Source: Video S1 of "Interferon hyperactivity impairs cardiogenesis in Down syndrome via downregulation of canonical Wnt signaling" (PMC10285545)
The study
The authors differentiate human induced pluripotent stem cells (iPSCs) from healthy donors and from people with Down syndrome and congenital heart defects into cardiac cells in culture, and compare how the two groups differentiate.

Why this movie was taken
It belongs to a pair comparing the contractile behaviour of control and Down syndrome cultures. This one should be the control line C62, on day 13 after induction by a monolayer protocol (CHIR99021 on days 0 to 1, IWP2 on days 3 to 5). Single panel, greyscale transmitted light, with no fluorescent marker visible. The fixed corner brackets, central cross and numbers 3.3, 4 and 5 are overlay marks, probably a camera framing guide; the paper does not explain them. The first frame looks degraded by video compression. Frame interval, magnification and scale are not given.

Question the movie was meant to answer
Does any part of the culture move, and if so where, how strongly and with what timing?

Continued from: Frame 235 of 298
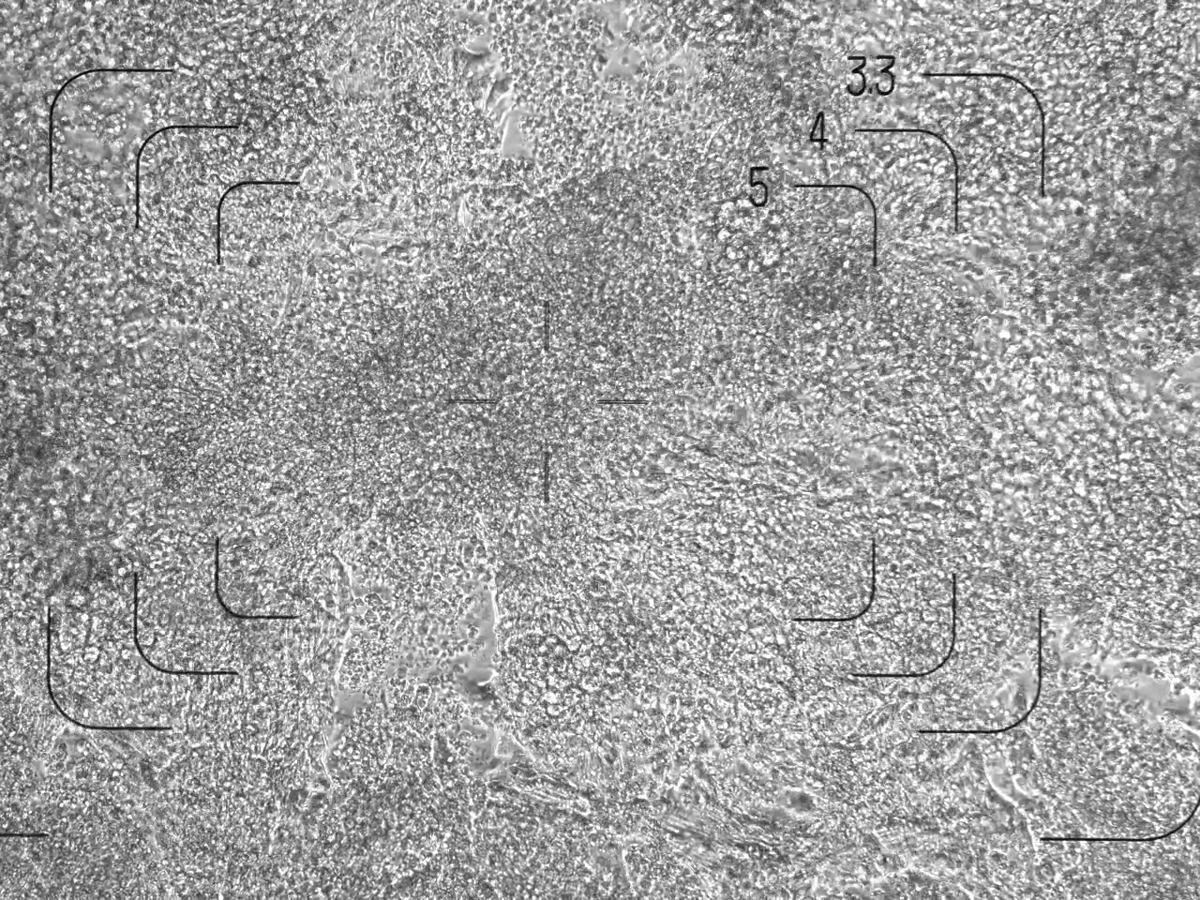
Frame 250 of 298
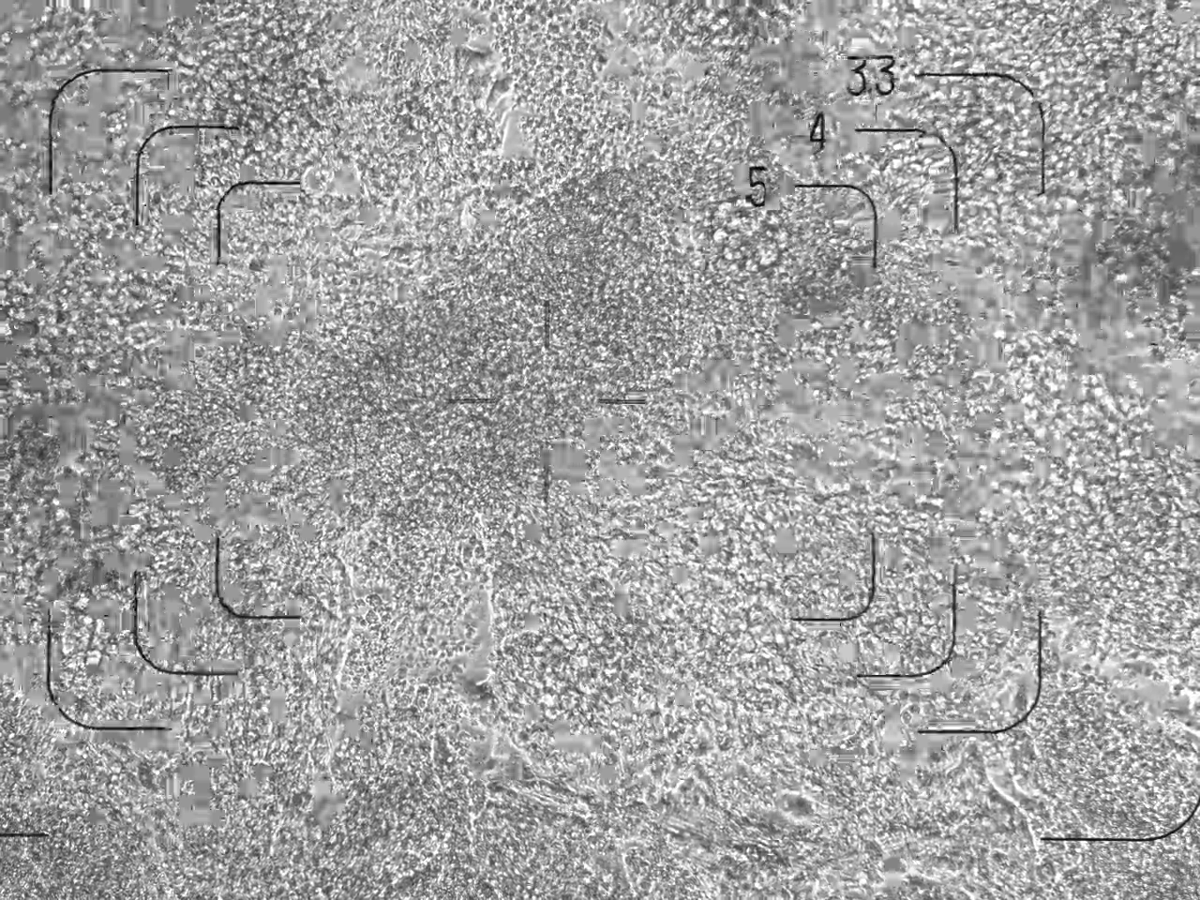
The sheet completes the fourth contraction, holds it and releases. Shortening ends by about frame 238, when the granular tissue right of and below the centre has gathered in so far that its apparent area is roughly a tenth smaller, while a strip just above it and the central dark band are stretched. The cells hold until about 241, then return between 242 and 249; the dark oval body, the ridge and the rounded-cell cluster slide back to their resting places, so this movement is relaxation.

It trails the onset by about 9 frames, as in every earlier beat although the beats were 66 to 71 frames apart, which favours a contraction duration set by calcium handling and not by the pacemaker. Both flanks let go within about a frame, and the central and granular tissue some three frames later. Part of the right flank again slides further before returning. That repeated overshoot suggests neighbouring patches pull against each other, so passive stretch as well as local calcium timing may shape the release order.

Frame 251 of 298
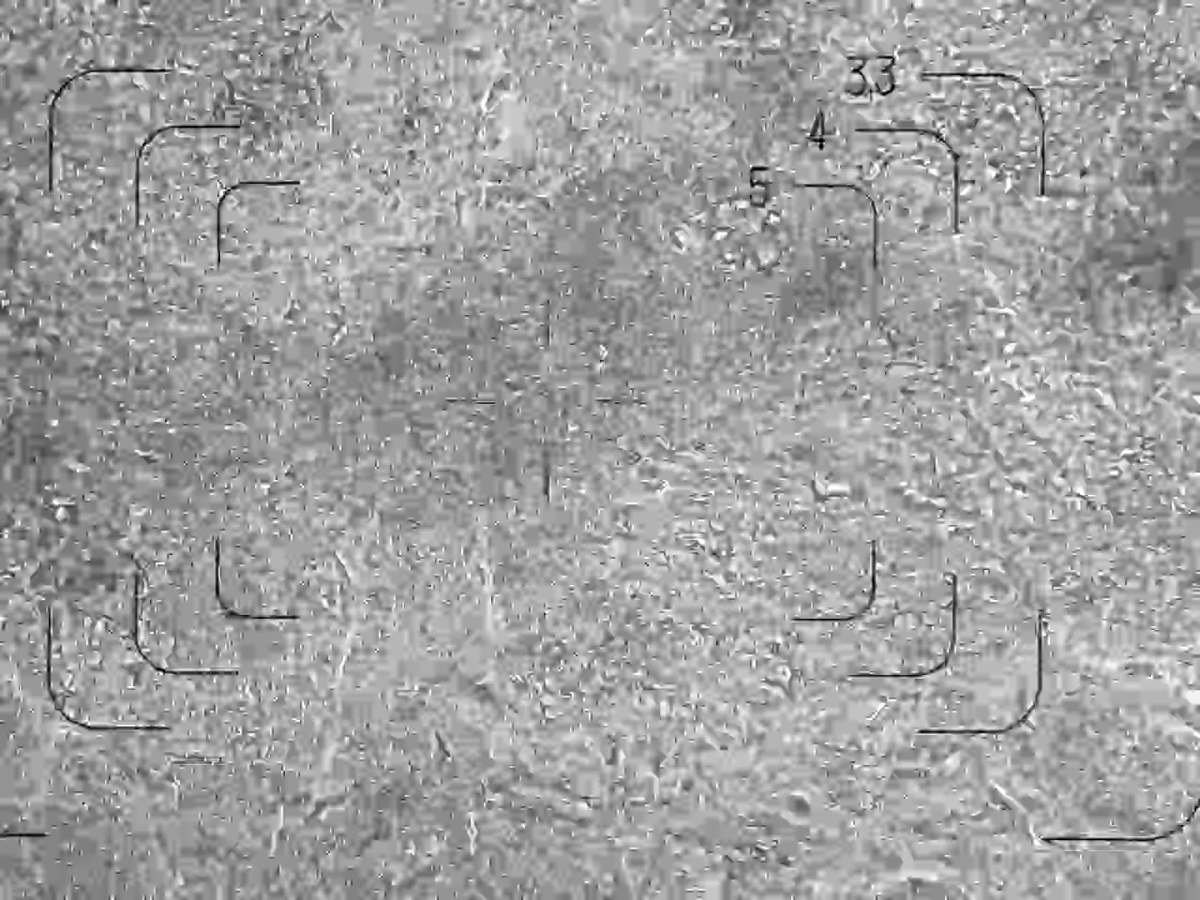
The sheet shows no movement that can be trusted across this single frame. Granular detail is lost everywhere at once, even where the framing marks are drawn, so this is a whole-image compression refresh and not cells flattening or shortening. The rounded-cell cluster, the upright ridge, the dark oval body and the broad darker tissue are all at or within a trace of their resting positions, so relaxation of the fourth beat is essentially complete. The cardiomyocytes have probably lowered their calcium through SERCA and the sodium-calcium exchanger, and the last cross-bridges are detaching.

The loss resembles the degraded first frame, 250 frames earlier. Such a refresh removes detail but displaces nothing, whereas each beat moved landmarks in opposed directions and brought them back, so the beats are a property of the tissue.

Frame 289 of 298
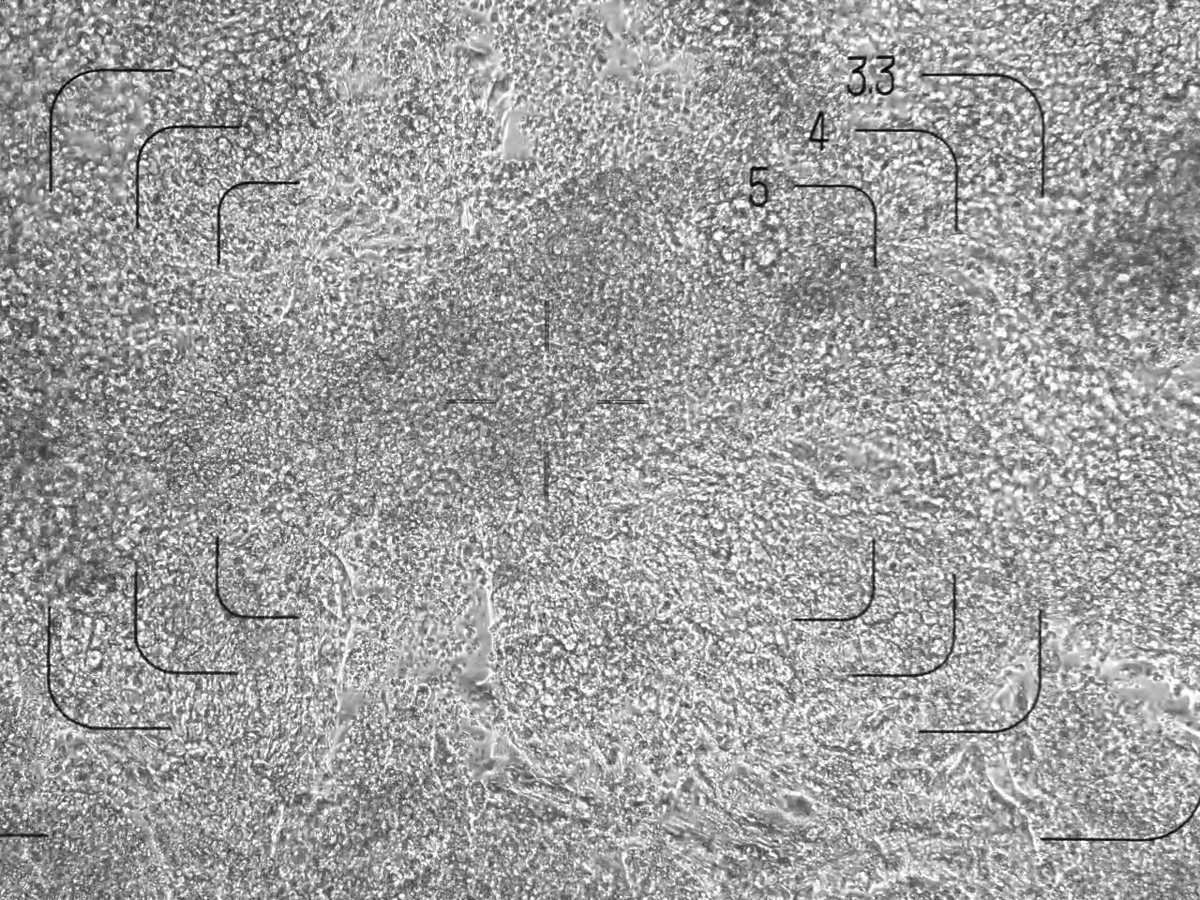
The sheet rests for most of this interval, and a fifth contraction begins at its very end. As image detail recovers, the granular cells and pale strands of the left flank, the upright ridge and the rounded-cell cluster sit at their resting positions and keep them through frame 288. The cardiomyocytes are probably in diastole, with calcium low, few cross-bridges attached and pacemaker currents drifting toward threshold.

At frame 289 the right flank and the granular tissue right of and below the centre stir, while the left flank stays almost still. Earlier beats began on both flanks with the left slightly ahead, so the impulse probably enters this time from another side. It is also early: previous onsets were 66 to 71 frames apart, but this one comes only about 56 frames after the fourth. An early beat with a changed order of activation suggests that a different pacemaking site fired before the usual one was ready, though the site itself is not visible.

Streaks right of the centre are clear in still tissue, so they are mainly resting architecture, perhaps aligned cells or matrix.

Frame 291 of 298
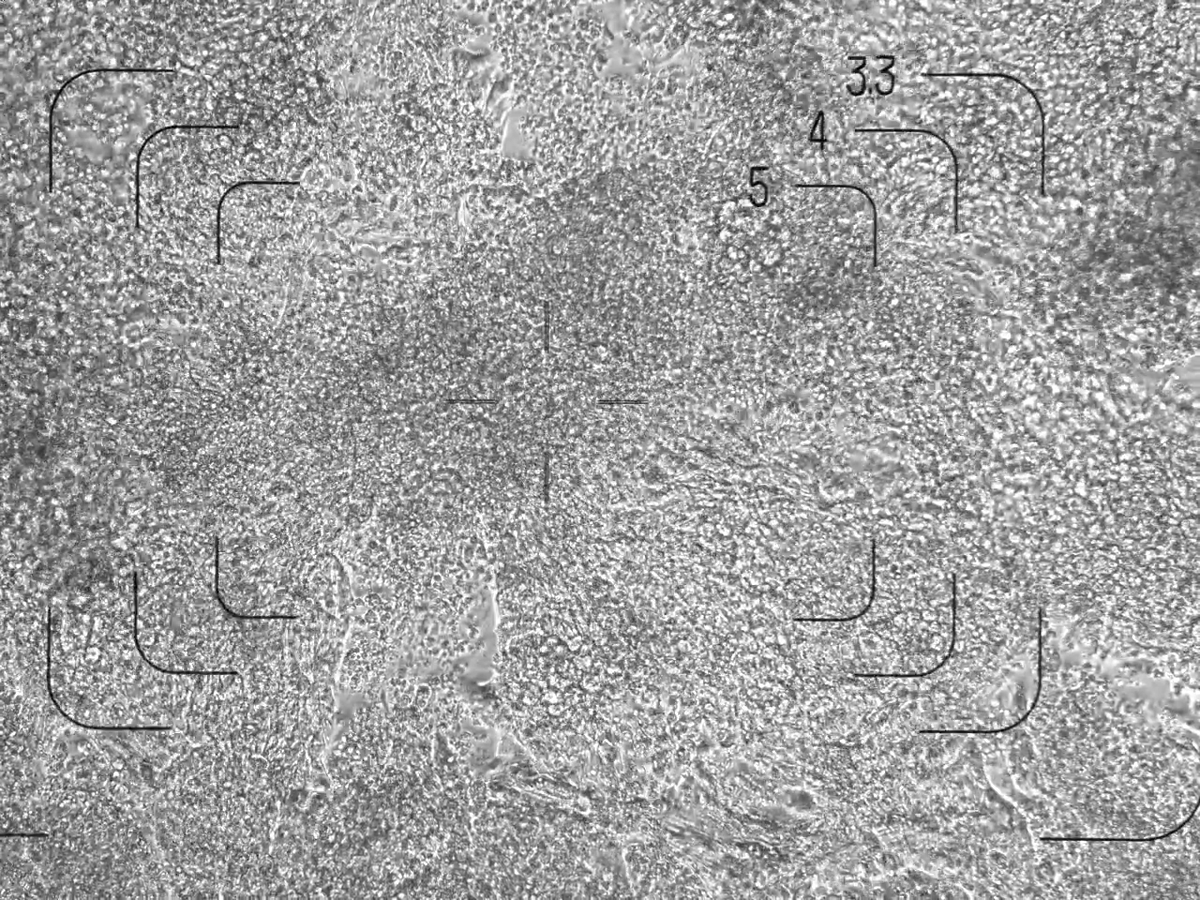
The fifth contraction develops fast, with coupled cardiomyocytes shortening as calcium probably rises. The granular tissue right of and below the centre draws in at once, the dark oval body moves clearly up toward it, and the upright ridge and rounded-cell cluster are pulled along. The left flank starts about one frame later relative to the rest than in earlier beats, then moves in its usual direction into its own patch. The smooth patches near the top move slightly and the far right one barely at all.

The tissue deforms as before, because the same cells contract and the same adhesions carry the pull; only the order of activation differs. That separates the two layers of the system: contractile architecture fixes where the sheet moves, while the site of firing fixes which side moves first. An early beat started by another spontaneously active area would explain both the short interval and the right-to-left delay; a changed conduction route from the usual site remains possible. Release is not yet visible.

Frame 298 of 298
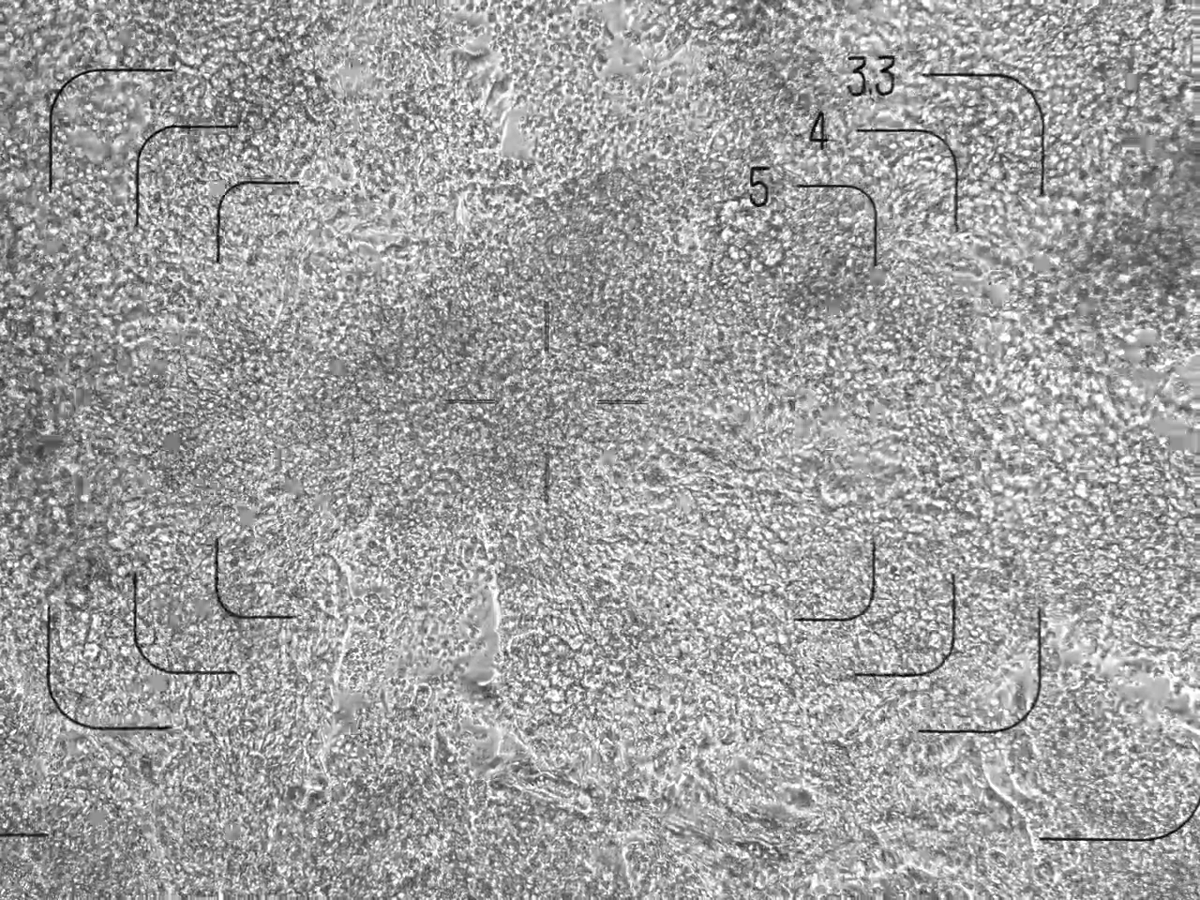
The fifth contraction reaches full strength, holds, and begins to relax on one side as the movie ends. Shortening is complete by about frame 293, with the dark oval body and granular tissue displaced as far as in earlier beats; the cells then hold until 296. At 297 and 298 the right flank starts to let go, while the left flank and centre are still held. In the earlier beats both flanks released within about a frame of each other, so the left now lags in release as it lagged in onset. This fits each region keeping its own contraction duration once activated.

Release starts 8 to 9 frames after onset, as before, although the interval before this beat was shorter. Pacemaking therefore varies while contraction duration hardly does, as expected if calcium handling sets how long cross-bridges stay engaged. The rest of the release falls outside the movie.

Overall, the sheet contains coupled, spontaneously beating cells, almost certainly cardiomyocytes, that move nearly the whole field at intervals of 56 to 71 frames. The movie gives no rate in real time.

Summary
The sheet beats spontaneously, so it almost certainly contains electrically coupled, immature cardiomyocytes. In other iPSC-derived cardiomyocytes, slow depolarisation triggers calcium entry and release, cross-bridges shorten the cells, and calcium removal with elastic recoil restores their shape; calcium and voltage are not visible here.

Five contractions begin near frames 26, 97, 163, 233 and 289, at intervals of about 71, 66, 70 and 56 frames. In each, the cells shorten within about 4 frames and hold for about 5; in the first four they return over about 7, and the fifth is only starting to release when the movie ends. Release starts about 9 frames after onset. It begins at the flanks and reaches the central and granular tissue about three frames later. Between beats every landmark returns to exactly the same place, which fits elastic deformation and not crawling. Every beat repeats nearly the same displacement pattern, but the early fifth one starts on the opposite side.

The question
Yes, the culture moves, over nearly the whole field. Cells converge on several patches: most strongly the granular tissue right of and below the centre, where apparent area falls by roughly a tenth, and smaller patches on the lower left flank and near both upper corners. Typical displacement is about 0.3% of the field width and the largest about 1.4%, against none between beats. The central dark band and the far right smooth patch move least; the rounded-cell cluster and upright ridge are clearly dragged. The timing is slow and fairly regular, apart from one early beat. Without a frame interval or scale there is no beats-per-minute rate or absolute displacement, force is not measured, and active shortening of an individual cell cannot be separated from passive pulling.

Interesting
1. The fifth beat is early and activates differently. Beats one to four begin on both flanks, the left slightly ahead, with nearly identical regional timing; in the fifth, the left lags the right by about one frame and also lags in release. A second pacemaking site probably fired first. Confidence is moderate, because it is one beat at a resolution of one frame, and mechanical onset need not follow electrical order [PMC7511828]. Voltage mapping over many beats would locate the sites.

2. Regions start together but let go at different times: contraction lasts about 9 frames at the flanks and 13 centrally. Part of the right flank even slides further as release begins, before returning. Longer calcium transients in the centre could explain the delay, but so could unequal neighbours pulling on one another, as reported for iPSC-cardiomyocyte sheets on rigid surfaces with uniform action potentials [PMC9299844]. I am confident of the pattern, unsure of its cause. Calcium imaging, and repeating the recording on a soft hydrogel, would separate these options.

3. The central dark band hardly moves and is stretched between the contracting patches. It may be thicker, stiffer, poor in cardiomyocytes, or simply balanced between opposing pulls. Troponin T and stromal-marker staining of the same field, plus stiffness measurement, would decide.

